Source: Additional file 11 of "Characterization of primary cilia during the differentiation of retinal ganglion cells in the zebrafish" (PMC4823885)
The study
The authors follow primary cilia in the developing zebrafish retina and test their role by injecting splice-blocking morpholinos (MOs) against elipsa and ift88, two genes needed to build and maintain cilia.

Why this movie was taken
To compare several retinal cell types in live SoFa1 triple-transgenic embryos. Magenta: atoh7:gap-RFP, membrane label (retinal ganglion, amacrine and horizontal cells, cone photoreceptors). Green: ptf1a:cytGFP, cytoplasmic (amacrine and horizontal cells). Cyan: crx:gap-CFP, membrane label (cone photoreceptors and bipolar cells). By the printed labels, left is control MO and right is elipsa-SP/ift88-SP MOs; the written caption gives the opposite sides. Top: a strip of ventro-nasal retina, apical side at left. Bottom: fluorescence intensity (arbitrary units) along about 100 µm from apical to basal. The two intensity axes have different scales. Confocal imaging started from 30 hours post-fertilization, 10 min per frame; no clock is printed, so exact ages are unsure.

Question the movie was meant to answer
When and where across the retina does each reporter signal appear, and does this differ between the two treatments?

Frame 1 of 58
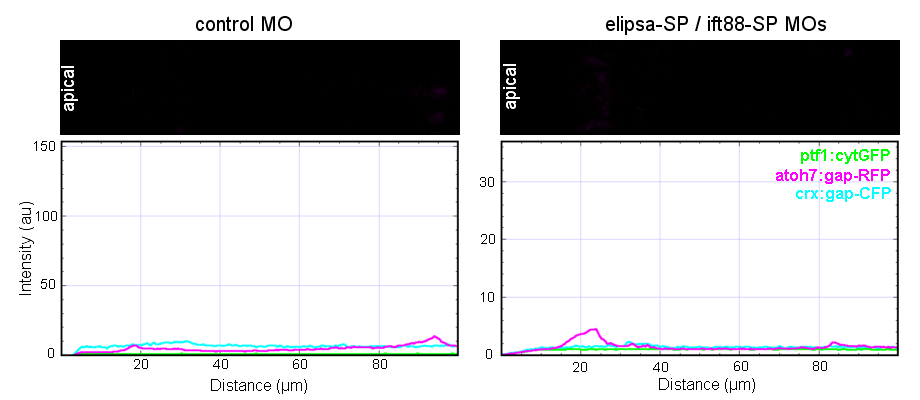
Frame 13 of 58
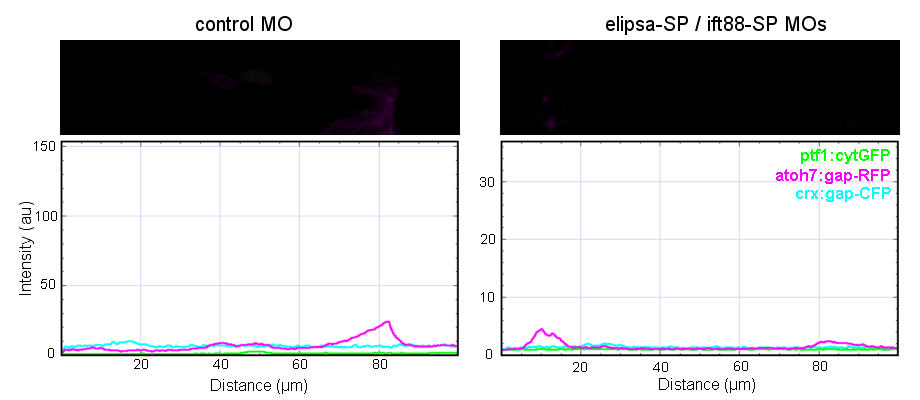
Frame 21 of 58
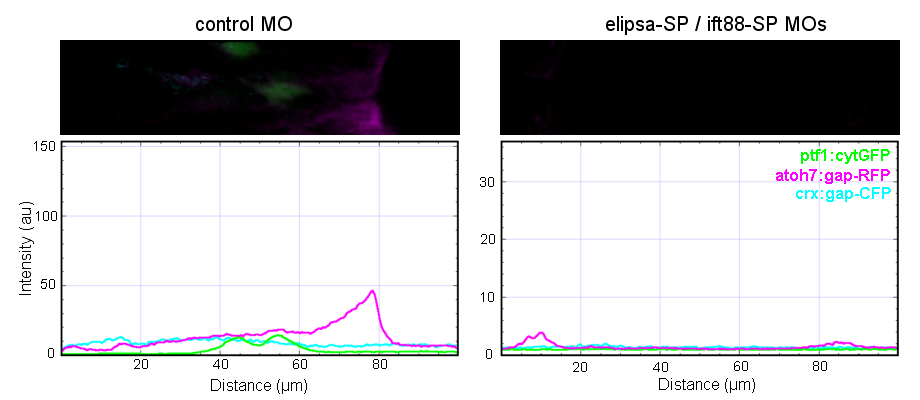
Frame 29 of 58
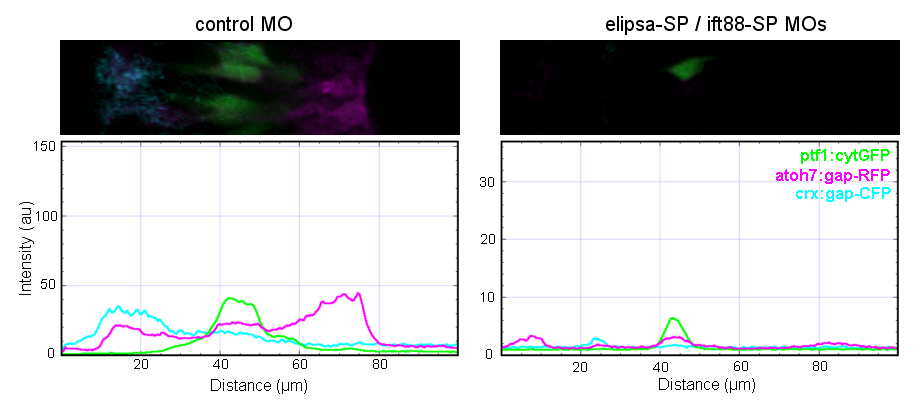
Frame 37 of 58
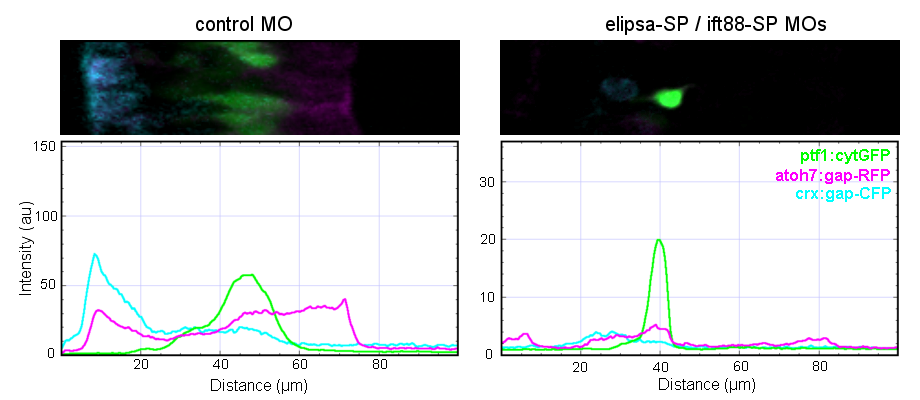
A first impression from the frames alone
An atoh7 cell moves basally, turns back, and seems to switch on crx during its return to the apical surface. Seen: a second atoh7 cell, not discussed in the notes, lies just apical to the first ptf1a cell. Read against the axis, its soma moves basally from about 37 µm (frame 12) to 45 µm (frame 17) while the tissue edge drifts apically. It then reverses to about 43, 36, 32, 29 and 28 µm in frames 18-23. crx speckle appears on or beside it at frame 20 and overlaps it in frames 21-23, with a crx spot or process reaching toward the apical surface. Reversal exceeds the basal-edge drift of a few µm. By frame 25 the crx-labelled cell spans about 10-28 µm. Inference: a presumptive cone (or other crx precursor) is caught switching on crx at depth and returning. Zebrafish photoreceptor precursors have since been described moving basally and then back (Rocha-Martins et al. 2023), so the behaviour has precedent. The tie between the turn and crx onset in an atoh7 cell is the useful part. Identity between frames 18 and 20 depends on continuity of lateral position.

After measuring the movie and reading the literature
Retinal cell dives, turns back, lights cone-lineage marker
In a living zebrafish eye, one young nerve cell sinks to the middle of the retina and turns around, and a marker of photoreceptor and bipolar cells first becomes visible in it as it starts back toward the outer surface.

What cannot be tested comes first: there is no z-stack, later fate or cone marker, and the full sequence is one cell.

In the labelled control retina, two faint atoh7 cells lie one behind the other at mid-depth from frames 10-12. The basal one switches on ptf1a. The apical one does not; its GFP stays near zero. Its RFP soma moves from 37 to 45 µm between frames 12 and 16, then returns to 27 µm by frame 23. In fractional depth this is 0.27, 0.48, 0.20, while the ptf1a neighbour shares the inward leg and then stays at 0.58-0.62. Drift is therefore a poor explanation, and the turn is seen in RFP alone.

The crx reporter is at background through frame 17, is possible in frame 18, secure in frame 19, and strong by frames 21-23. The CFP image, however, jumps sideways by up to 9 µm while RFP stays still. I therefore compared the soma with 144-156 other positions per frame. With strict registration, frames 19 and 21-23 exceed all of them; frames 18, 20 and 24 do not. With tolerance for the jumps, frames 18-24 all do. Frame 25 fails both ways. The reader's last point, that the crx cell at frame 25 is this cell, is not supported.

Does it repeat? In the morphant panel, two cells first clearly show crx at about 36 µm and move to about 25 µm, with landmarks drifting about 3 µm. Their inward leg is not seen. Against a general rule, small RFP-negative crx patches appear apically in both panels, and in the morphant panel they come first. Two atoh7 transplant movies gave no clear turn and have no crx channel.

The best reading is a photoreceptor, probably cone, precursor on a basal excursion. A return for division is not excluded: plain pre-mitotic migration lasts about 30 min in this tissue, while this return takes an hour with no rounding seen, but a committed precursor might divide later. Cause is untested. CFP must mature and reach the membrane, so the gene was probably active before the turn; only visibility begins during the return.

The source paper shows layer order, profiles and percentages, and I found no cell tracks. A review I opened already reports zebrafish photoreceptor precursors seen deep and then apical; the 2023 study the reader named could not be found. What is left as new is the timing of first visible crx against the turn, in one cell.

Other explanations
1. Two cells: the atoh7 cell leaves and another crx cell lies more apically. For: 10 µm projection, CFP jitter, 10 min sampling, failure of f25. Against: smooth RFP track f17-23 at lateral 8-10 µm; matching CFP shape in f19, f21-23. About 15%.
2. A progenitor, or committed crx precursor, returning to divide. For: cone precursors divide apically and were seen more basally before (review). Against plain pre-mitotic migration: in zebrafish retina persistent apical movement begins about 30 min before metaphase, whereas this return lasts 60 min or more at about 0.3 µm/min with no rounding by f25. Plain progenitor about 8%; a committed precursor that later divides is compatible with the best reading and untested.
3. Bipolar cell. Against: atoh7 reporter, apical heading. About 5%; final fate not followed.
4. Horizontal cell, which also turns back. Against: GFP near 0, CFP-positive. About 1%.
5. Drift or focus. Against: landmarks and ptf1a neighbour do not reverse. About 1%.
6. GFP bleed-through (a known problem, Methods). Against: soma GFP about 0. Under 1%. It may explain CFP patches on GFP cells elsewhere.

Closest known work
Nearest opened: PMC5767219, a review stating that zebrafish photoreceptor precursors were seen at more basal locations before being seen apically before division (Suzuki et al. 2013), and that organoid photoreceptors slowly move basal to apical. Same: deep precursor and apical return. New here: one cell with both legs and the time of first visible crx reporter relative to the turn.
PMC9208757 (opened): horizontal cells move bidirectionally; it cites Rocha-Martins et al. 2021 for photoreceptors on radial routes. Differs: ptf1a cells.
PMC4529032 (opened): horizontal cells turn around; SoFa1 used for layer formation.
PMC8356022 (opened): mouse rod nuclei, repeated apical translocations; different species and stage.
PMC2791877 (opened): progenitor nuclear migration; not crx.
PMC3485567 (opened): clones; no relevant passage found on crx.
PMC3773785 (Suzuki 2013): tried, not available. Rocha-Martins et al. 2023: not found by searches and not read; the reader's description of it is a lead only.

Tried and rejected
Tissue drift as cause of the turn. GFP bleed-through as source of CFP. Using f18, f20, f24 as strict co-label and f25 at all. Counting the lower control cell: its CFP stays 1-2. Counting the control edge cell (f15, f17): cut by the strip. The morphant upper cell at f34 (GFP overlap). MOESM6/7 as repeats. A sister origin for the atoh7/ptf1a pair: no division seen, dropped from the novel case. A general rule that crx appears at depth first: contradicted by apical patches in both panels.

